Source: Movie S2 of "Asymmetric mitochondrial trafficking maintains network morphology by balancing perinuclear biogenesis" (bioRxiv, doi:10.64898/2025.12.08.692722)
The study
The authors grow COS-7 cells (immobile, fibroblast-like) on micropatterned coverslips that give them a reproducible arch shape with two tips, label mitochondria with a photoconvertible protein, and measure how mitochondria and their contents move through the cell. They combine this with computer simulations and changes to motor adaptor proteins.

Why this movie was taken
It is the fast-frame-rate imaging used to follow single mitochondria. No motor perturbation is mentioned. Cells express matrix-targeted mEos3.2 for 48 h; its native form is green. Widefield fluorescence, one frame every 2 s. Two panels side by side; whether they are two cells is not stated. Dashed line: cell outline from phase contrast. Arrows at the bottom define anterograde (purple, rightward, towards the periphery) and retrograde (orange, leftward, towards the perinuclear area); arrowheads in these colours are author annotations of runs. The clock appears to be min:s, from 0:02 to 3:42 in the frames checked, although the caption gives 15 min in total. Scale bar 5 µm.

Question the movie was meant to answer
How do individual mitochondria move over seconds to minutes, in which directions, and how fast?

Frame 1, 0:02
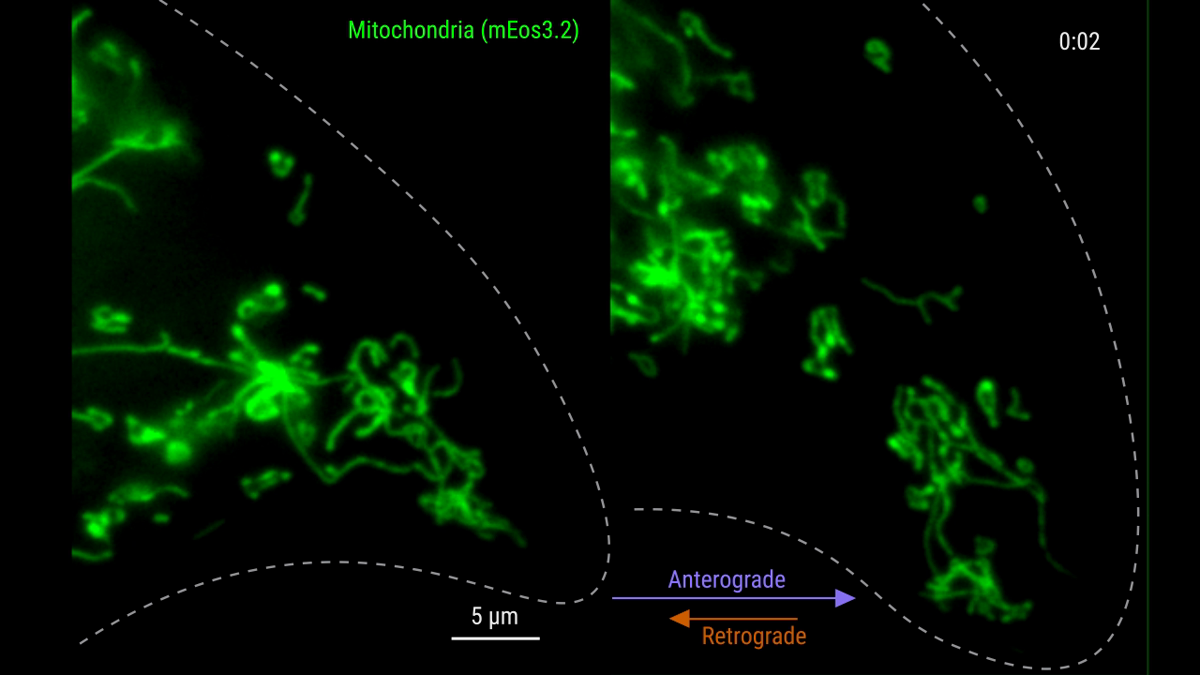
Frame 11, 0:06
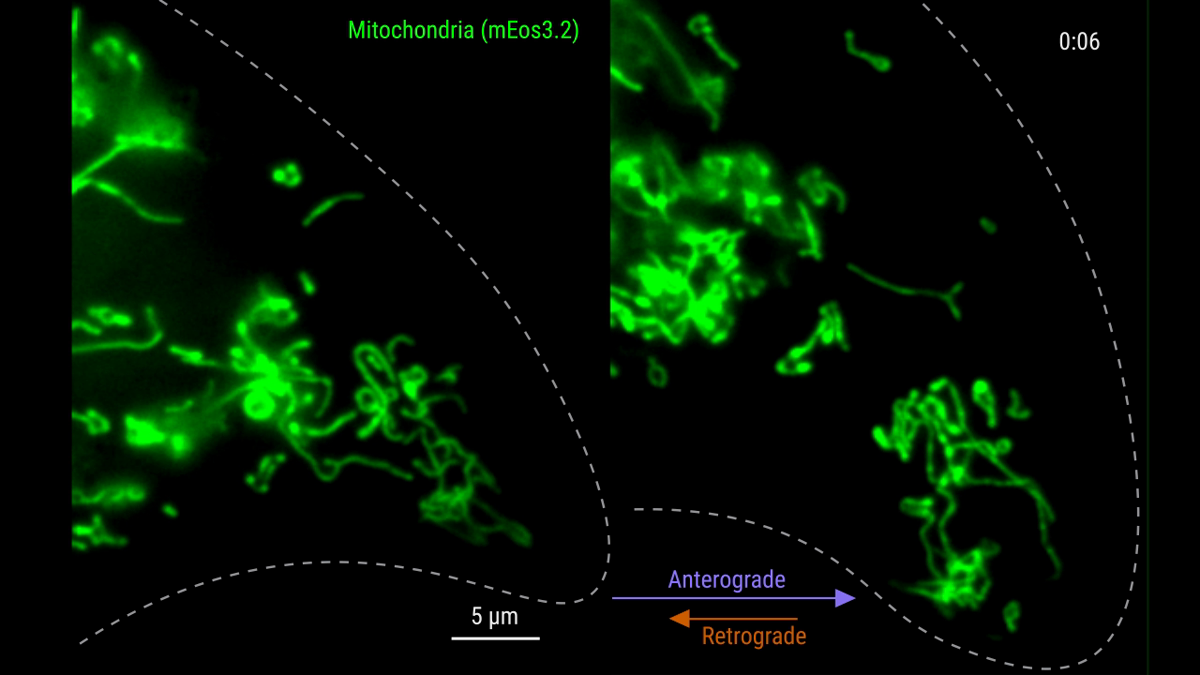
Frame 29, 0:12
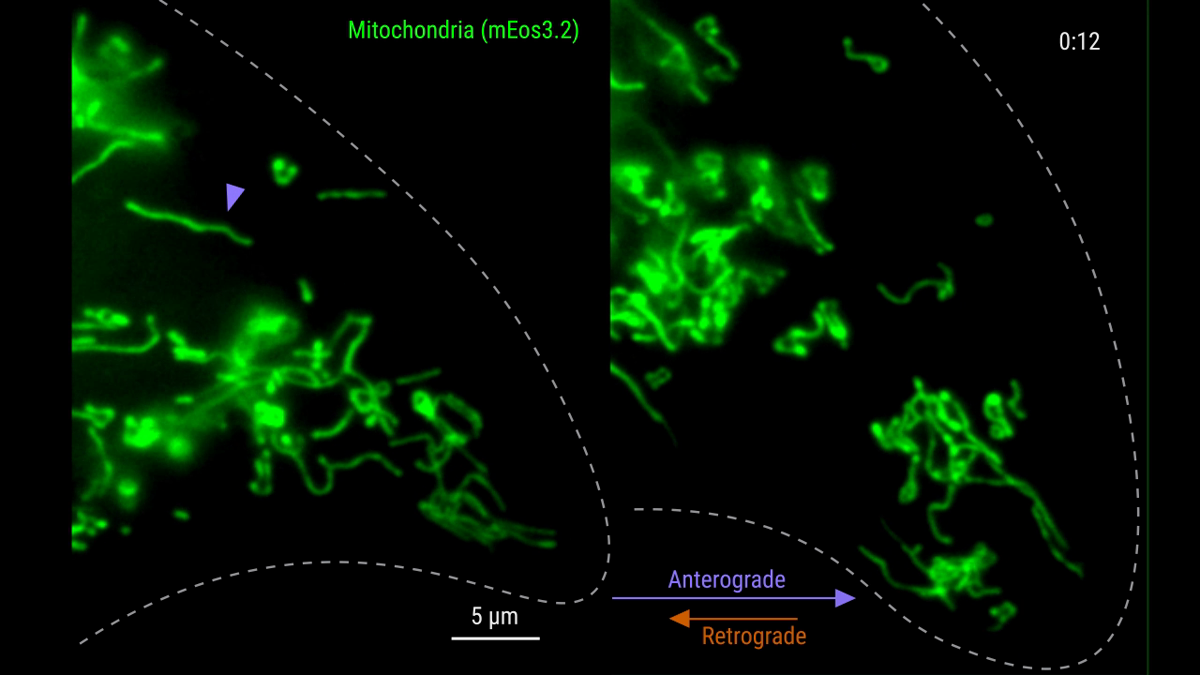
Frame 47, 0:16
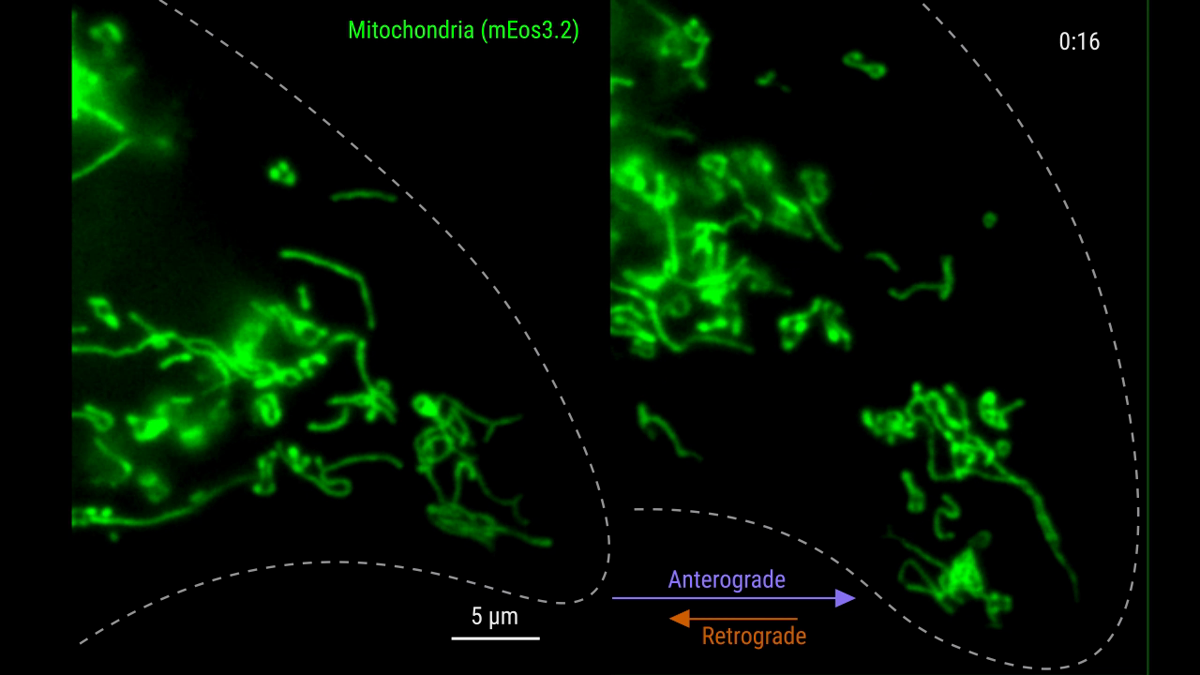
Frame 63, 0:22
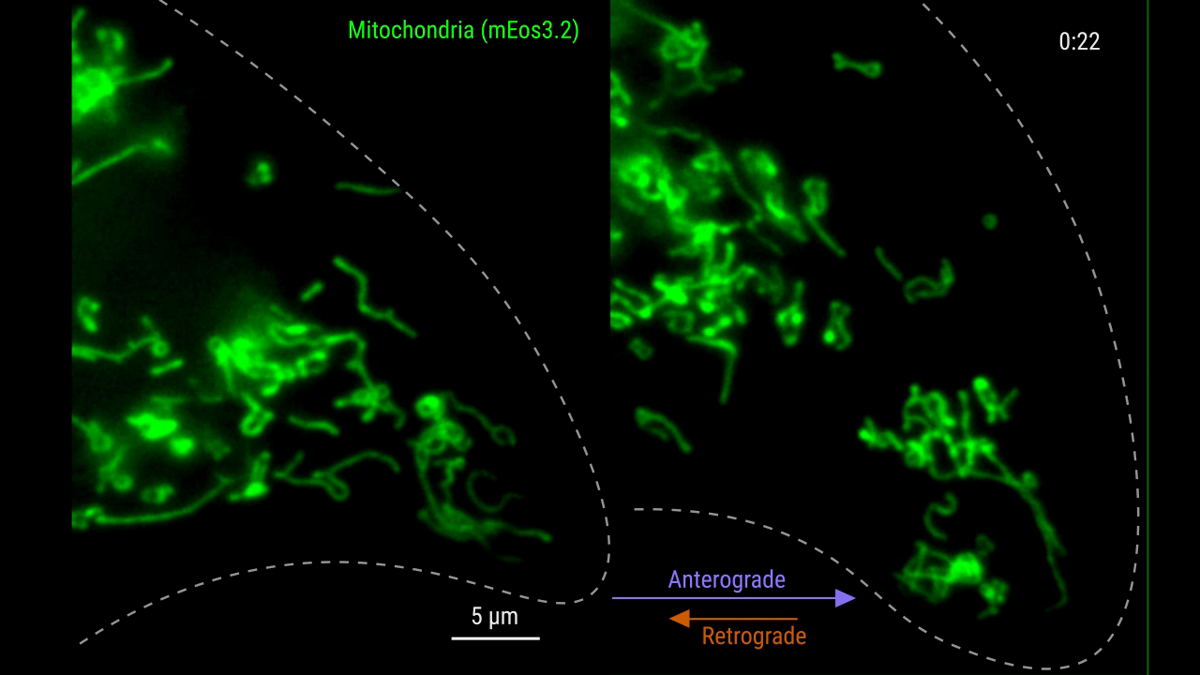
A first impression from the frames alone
Tip network slowly reorganises from extended clusters into a rounded, isolated skein. Seen: at frames 1-29 the second panel's tip has an upper and a lowest cluster joined by a long strand along the convex side. Around frames 291-349 these come together, and from about frame 556 to 671 they form one compact, curled ball of looping tubules, with a clear gap from the outer cluster after near-bridging at frames 431-517. The first panel's tip also goes from fairly straight strands toward curved loops. This is a minutes-long trend beneath the seconds-scale motion. Inference: outward pulling on curved or looping microtubules that cannot extend farther could wind mitochondria into a skein, and local retention could then isolate it. Loss of tension after the link to the interior breaks is an alternative.

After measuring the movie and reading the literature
Mitochondria at a cell tip gather into skein
In one of two filmed cell tips, scattered mitochondrial threads clearly draw together into a tangle about a third tighter, nearly all of it before the tangle separates from its neighbours; curling could not be shown by measurement, the cause is untested, and the only other tip checked shows contraction and spreading back and forth rather than a one-way trend.

What is missing comes first. The proposed mechanism needs labelled microtubules, a cut of the bridging tubule and many tips; none is available. Three tests I could run went against it: panel 2 curvature does not rise, compaction does not follow the break, and the one other tip shows no one-way trend.

What is seen is narrower but real. In 1 of 2 panels, two groups of mitochondrial tubules near a cell tip become one compact, looping tangle. Taking always the 35 µm of tubule nearest the tip, Rg falls from about 3.5 to 2.4 µm and the enclosed area roughly halves, from 56 to 27 µm2. This survives changes of length and threshold and exceeds surrogate series. It is not smooth: the area returns to its starting value, 57 µm2, around frames 361-391 before falling again. The other panel compacts only slightly, and not at the longest skeleton length.

Curling is visible by eye at the end but not demonstrated. Panel 2 curvature and rim orientation show no trend, though the core is unresolved; panel 1 curvature rises slightly. The late gap of about 3 µm is no wider than that around the lowest cluster at the start.

Order matters. The bridging tubule touches on and off until about frame 495, by which time Rg is 2.49 µm; afterwards it averages 2.45. Loss of tension cannot explain most of the change, although the area shrinks a little more.

Movie S1 gives one comparison tip, imaged for 90 minutes. It gathers, scatters and gathers, with Rg from about 2 to 5.7 µm and an overall upward trend. Falls as large as panel 2's are found in 2 of 26 overlapping 15-minute windows, so they occur but are not common. The simplest reading, about even odds, is that a confined and motile tip population swings between loose and dense states. Motors, fusion and reversal of this skein are inferred. Curved-track winding, actin contraction and light stress remain open.

The paper reports retention of peripheral material and models tangling and pile-up; in what I read and viewed it does not report this rearrangement. The nearest work opened concerns cytoskeletal shaping of single mitochondria. What is new is one clear instance of collective gathering.

Timing needs the authors: about 448 distinct images at 2 s gives 15 minutes, yet the clock ends at 3:42. One annotated run moves at about 2 µm/s by the clock, 0.5 µm/s at 2 s per image; the paper's median is 1.81.

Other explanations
(1) Outward pulling on curved or looping microtubules winds tubules up (the reader's idea), about 20%. For: thin tubules follow curved paths on the distal side at frames 547-555 and 587-597; panel 1 curvature rises slightly (p 0.03). Against: in panel 2 curvature and rim orientation show no trend, and the distal edge if anything moves away from the tip (4.9 to 6.8 µm, surrogate p 0.054). Microtubules unlabelled: untested.
(2) Loss of tension after the link breaks, about 5%. Against: Rg was already 2.49 µm at frames 439-501 versus 2.45 after. For: the hull shrinks further afterwards, 37 to 30 µm2.
(3) Contraction or actin assembly at the tip, about 12%. For: actin cycles through mitochondrial subpopulations in about 14 min in HeLa, with similar dynamics in COS-7. Against: its reported effect is fission and lower motility; no obvious fragmentation here (by eye). Actin unlabelled; the outline is a fixed overlay, so edge retraction is invisible.
(4) Light stress, about 8%. For: the fast movies follow 405 nm perinuclear photoconversion and imaging is dense. Against: no obvious swelling; motility continues (by eye). No low-light control.
(5) Projection or defocus, about 5%. For: tip-2 sharpness falls. Against: the result holds across thresholds; rim tubules stay resolved.

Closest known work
Nearest opened: PMC10008531 (passages): in Xenopus melanocytes microtubules, F-actin and vimentin set the shape and curvature of single mitochondria, which fluctuate over seconds to minutes. Same: cytoskeleton-shaped curved mitochondria. Differs: single organelles. Left as new: collective gathering of a tip network into one skein, n = 1 of 2 panels, cause unknown.
PMC6013701 (passages): rods shorten in about 80% of retrograde runs and mostly keep length in anterograde runs. Differs: single rods.
PMC5056443 (passages): actin cycles through mitochondrial subpopulations in 14 min (HeLa), similar dynamics in COS-7, with fission and reduced motility. Differs: fragmentation, not gathering.
PMC11076292 (passages): interphase actin wave fragments microtubule-tethered mitochondria, then mixing. Differs likewise.
PMC7478960 (title and opening only): KIF5B-driven mitochondrial tubulation; relevant to protruding tubules, not opened.
Nine searches, titles and abstracts of open papers only, showed no paper on a tip network compacting into a skein; absence is not proof.

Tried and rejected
Fixed-box Rg at tip 2 dropped sharply near frames 500-540, which would have favoured the link-break idea; rejected because the inner cluster shares the box and its movement changes the value, and replaced by a fixed skeleton length nearest the tip. Largest-component hull jumped with connectivity. Chord/length and rim orientation gave no trend in panel 2. First Movie S1 Rg mixed tip and inner material; redone on tip-only magenta. First clock reading missed the clock box; redone.

